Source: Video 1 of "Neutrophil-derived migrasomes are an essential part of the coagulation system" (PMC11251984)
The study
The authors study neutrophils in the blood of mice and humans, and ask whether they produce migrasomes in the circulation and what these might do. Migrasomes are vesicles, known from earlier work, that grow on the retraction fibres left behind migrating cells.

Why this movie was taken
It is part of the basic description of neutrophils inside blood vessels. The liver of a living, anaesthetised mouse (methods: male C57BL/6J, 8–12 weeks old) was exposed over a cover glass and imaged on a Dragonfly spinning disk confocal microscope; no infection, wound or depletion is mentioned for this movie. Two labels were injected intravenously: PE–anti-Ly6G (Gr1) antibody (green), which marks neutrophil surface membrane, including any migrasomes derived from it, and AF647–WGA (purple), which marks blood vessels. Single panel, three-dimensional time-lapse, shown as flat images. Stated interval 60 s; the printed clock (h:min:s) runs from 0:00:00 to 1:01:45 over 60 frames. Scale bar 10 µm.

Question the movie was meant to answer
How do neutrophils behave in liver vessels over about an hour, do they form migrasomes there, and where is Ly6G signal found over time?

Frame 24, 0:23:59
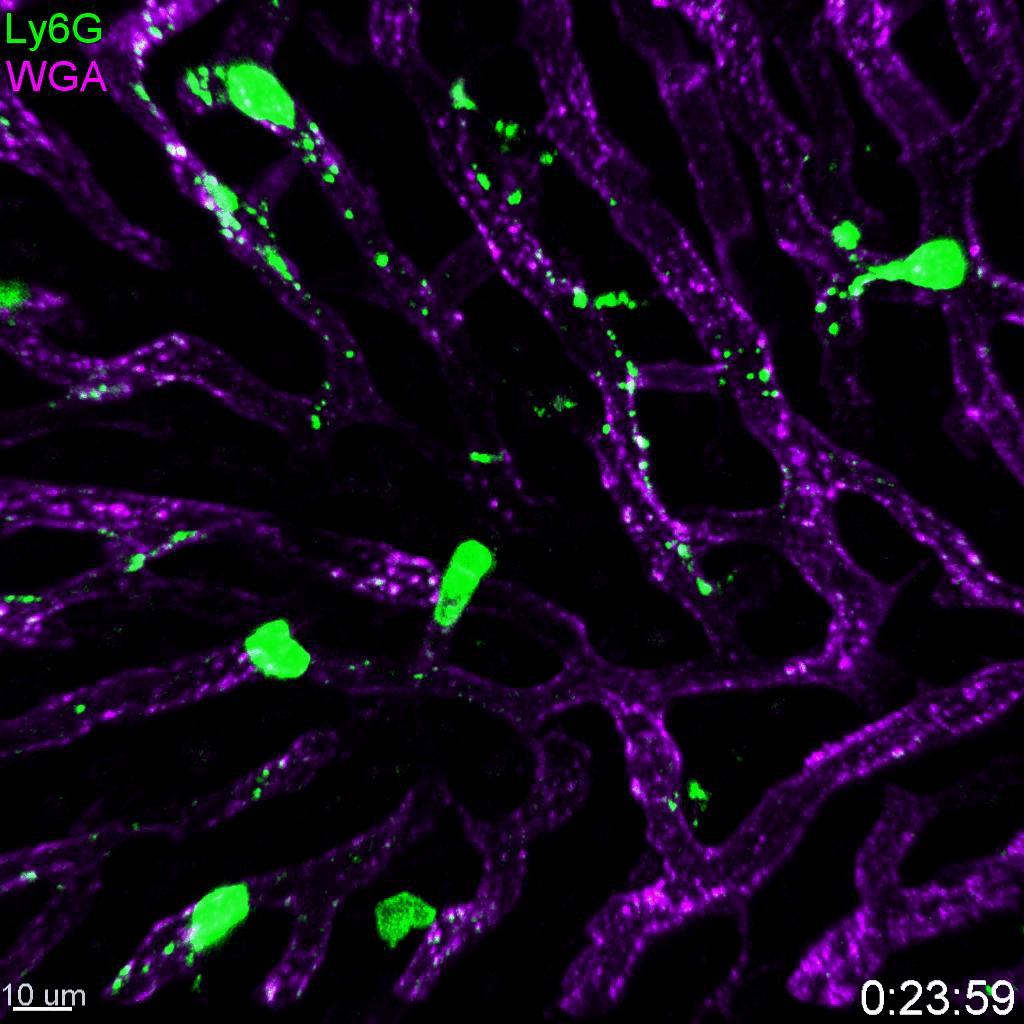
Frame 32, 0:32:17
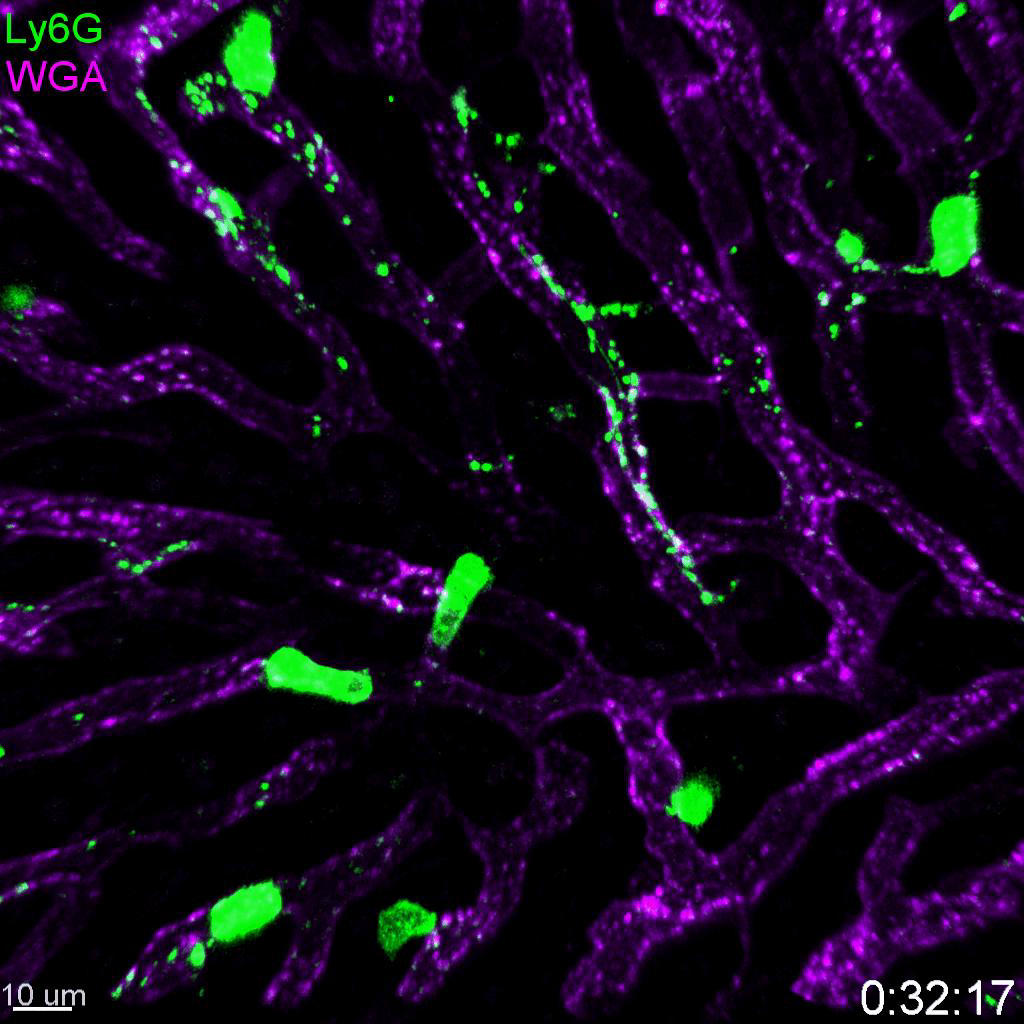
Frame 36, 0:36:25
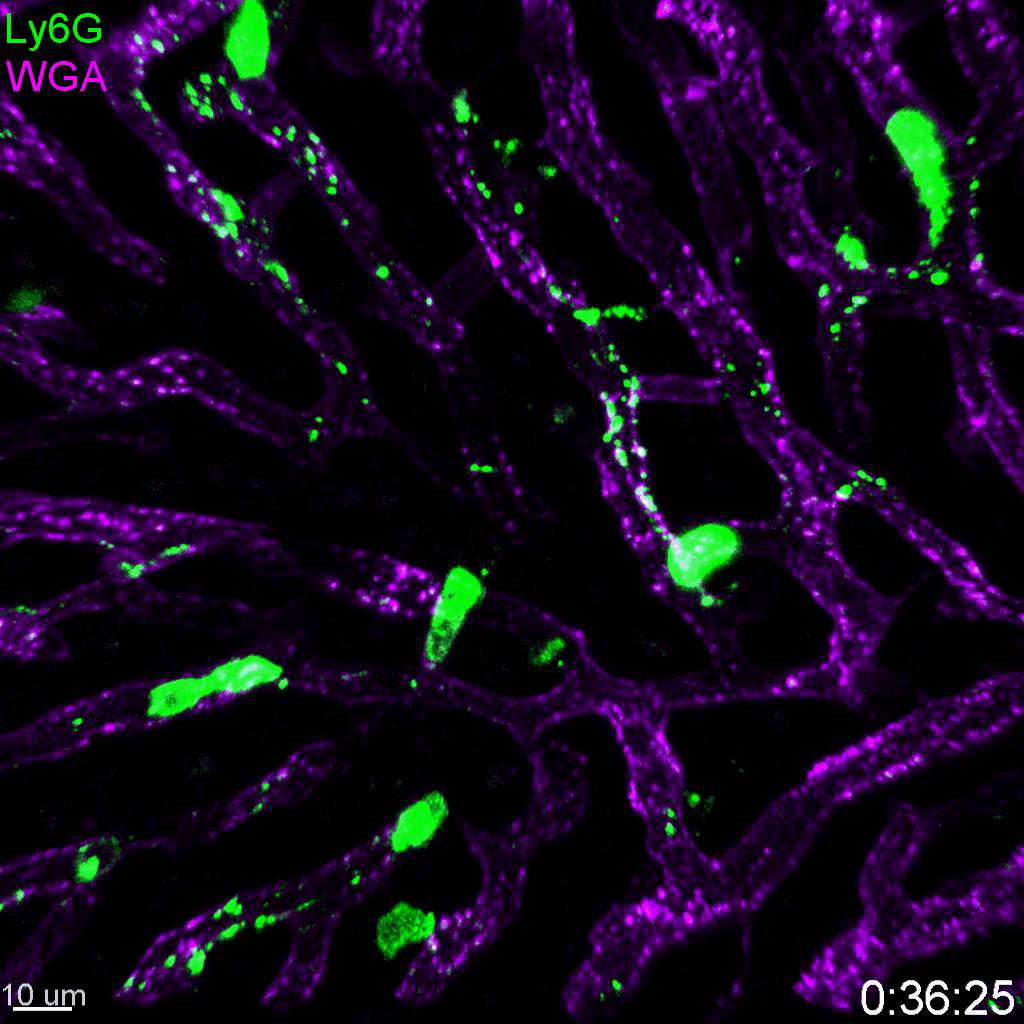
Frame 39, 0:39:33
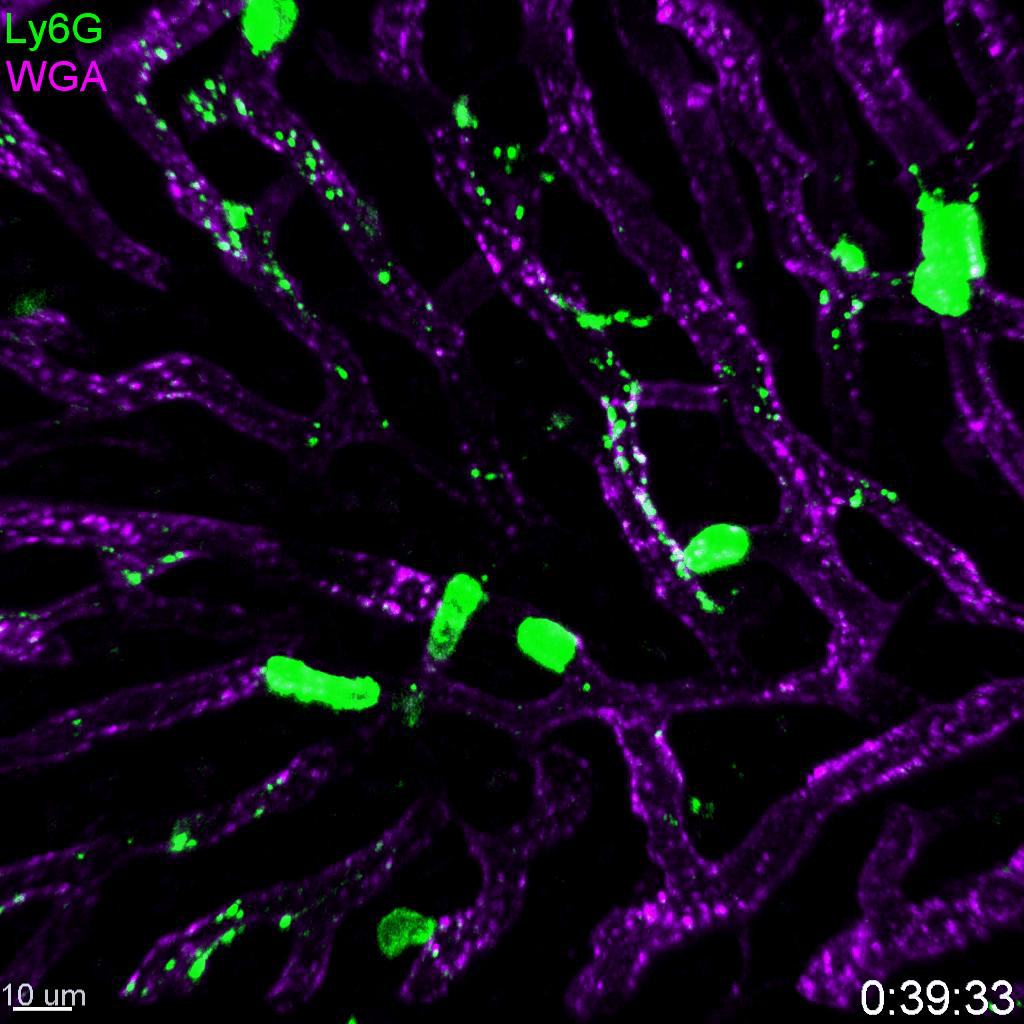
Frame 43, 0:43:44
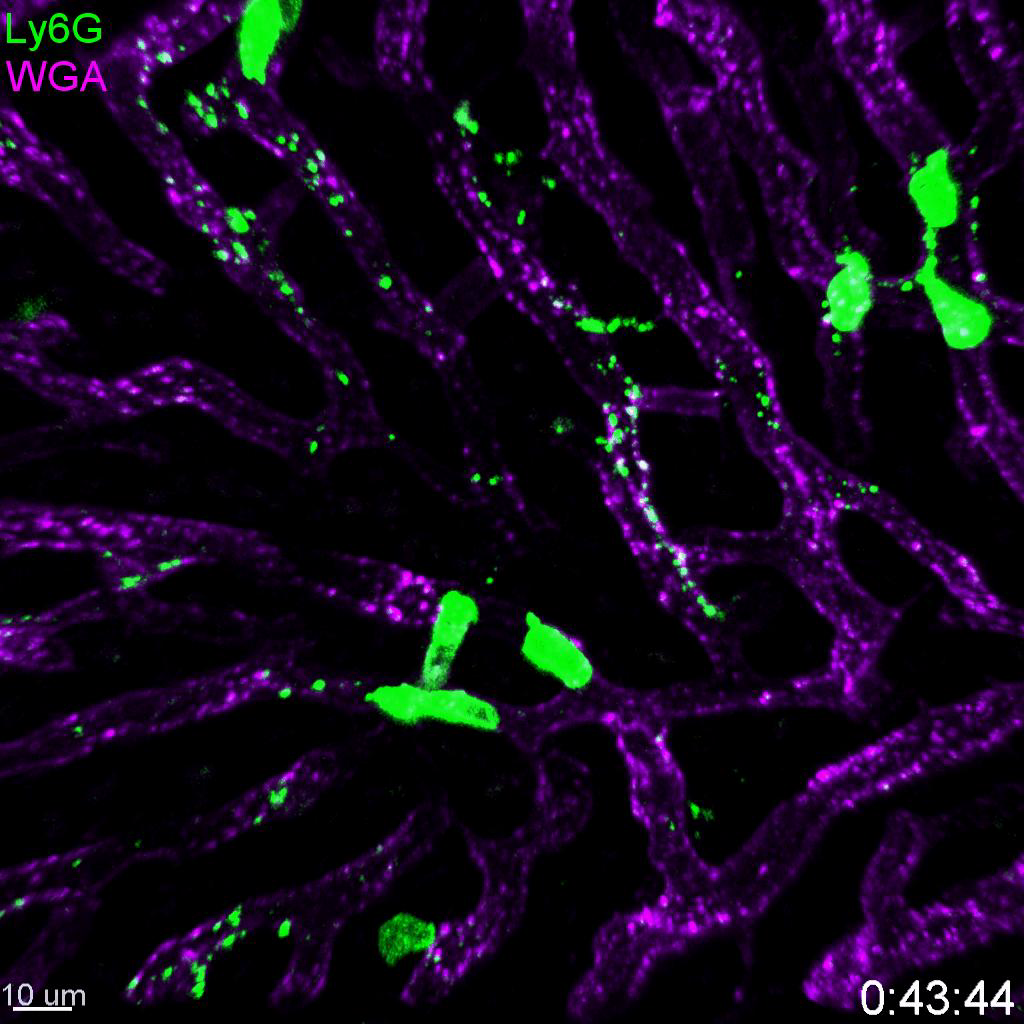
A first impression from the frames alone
Membrane strands about 90 µm long appear within one frame interval, then recoil and bead. Seen: no body at 27:06; by about 28-29 min a round, knobbly body sits at the distal end joined to more than one long Ly6G strand. The upstream part shortens and the rest beads in place. Known: neutrophils under flow pull membrane tethers, and rolling neutrophils have been described to shed long tether-derived structures. Inference: flow, not crawling, made this trail, so there may be two routes to intravascular Ly6G beads with different composition. It is striking in a liver with no stated infection, and it weakens reading every beaded row as a crawling track.

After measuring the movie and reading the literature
One fast neutrophil leaves long strands that bead
Once in an hour of imaging a mouse liver with no stated infection, a neutrophil and a bundle of membrane strands spanning about 90 micrometres appeared between two frames a minute apart; the cell was gone two minutes later and the strands shrank and broke into beads, so this one trail was probably drawn by blood flow, although flow itself was not measured.

Flow was not measured here, so what drew these strands is inferred, and it happened once. The source paper reads Ly6G beads in liver vessels as migrasomes, vesicles that grow on fibres behind migrating cells. The question is whether one trail was laid by crawling.

The event is real. At 27:06 the sinusoid holds a sparse bead row. One frame later a round neutrophil sits at its distal end, joined to thin strands. The longest continuous signal jumps from 3 to 93 µm, and a fourfold lower threshold finds nothing comparable in the earlier frames sampled. A whole-movie search for thin objects picks out this event alone. Drift is smooth and control vessels do not step. The signal includes older beads and overlapping strands, so one 93 µm tube is not proven.

By the next frame one upstream end has drawn back about 19 µm, past beads that stay put. The body turns patchy and is gone by frame 30, and the strands break into beads over about six frames. Distally the Ly6G area rises 3.2-fold, then declines; upstream nothing is gained.

Crawling fits poorly. If one cell laid the whole run it moved at about 90 µm/min, against a tracked maximum of 13.5, though tracking excluded faster moves. Roundness, parallel strands and recoil fit tethers drawn by flow. Several fast cells, or strands bridging older beads, remain possible; several slow cells do not.

Counts narrow the claim. Of four brief visits to this vessel stretch, one left material; of 35 abrupt arrivals in the field, one came with long new strands. Fast arrival alone is therefore not enough, and one event says nothing about how most bead rows form.

The paper shows this moment: Fig. 1b at 28:08 is a migrasome example, and the passages read do not discuss its speed, recoil or origin. Tethers from rolling neutrophils, and remnants that round up, are already described (PMC8230032), with 30 µm the longest in one flow chamber. Vesicle release by rolling and crawling neutrophils in healthy liver is reported too. Tension can bead a membrane tube, a first step of migrasome formation, so the two classes may overlap.

What is left is one new case of a known kind: unusually long, quick to bead, in liver with no stated infection. Surgery and the injected antibody may have primed the cells (inference). Fast imaging with a plasma tracer, and a comparison of bead contents, would test flow and whether there are two routes. The other movie cannot.

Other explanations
1. Two or more fast cells within the minute, or strands bridging older wall beads: about 15%. For: separate blunt upstream ends, pre-existing bead row. It would shorten each strand but still needs fast movement. Several slow cells are excluded: no bodies or strands there in frame 27.
2. Active crawling with retraction fibres: about 9%. Against: about 7 times the fastest tracked step, though tracking excluded faster moves; round body.
3. Extracellular trap or dying cell: about 3%. For: patchy body in frame 29. A cell leaving during the z-stack also explains that. No DNA label, so untested.
4. Refocusing or display change: under 2%. Smooth drift, flat controls, low-threshold test negative beforehand.
5. Motion smear in the z-stack: under 2%. Strands persist and bead over several frames.

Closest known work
Nearest opened: PMC8230032 (passages), review of neutrophil tethers. Same: neutrophils rolling under flow in vivo draw tethers; those that break along their length leave elongated structures (ENDS) that contract and round up; Ly6G antibody used. Differs: tethers about 20 µm, inflamed or high-shear settings, rounding over 4 h. It summarises the primary ENDS paper (Marki 2021, J Exp Med), which I did not find or open.
PMC4928115 (passages): flow chamber, about 5 tethers, longest 30.1 µm, grape-like structures on some. Differs: in vitro, shorter.
PMC10897202 (passages): neutrophil vesicle release in liver sinusoids of healthy and endotoxaemic mice, during rolling and crawling, likened to migrasomes. Closest in tissue and state; no strands of this length or recoil in the passages read; videos not seen.
PMC9950420 (passages): a tension jump beads membrane tubes, the first step of migrasome formation. Differs: model system.
PMC11900186 and PMC7806483: search openings only.
Left as new: one example with a strand bundle spanning about 90 µm, beading within minutes, in liver with no stated infection, and used in print as a migrasome example.

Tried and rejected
Refocusing, drift, display change, z-stack smear. A second comparable event: none in any frame, none in 34 other abrupt arrivals or 3 other visits. Bead-peak counting: uninformative. Unregistered kymograph was distorted by drift, redone. Flow direction, flow speed and bead content cannot be measured here. Searches found no paper describing strands of this length in liver; the primary ENDS paper was not found.

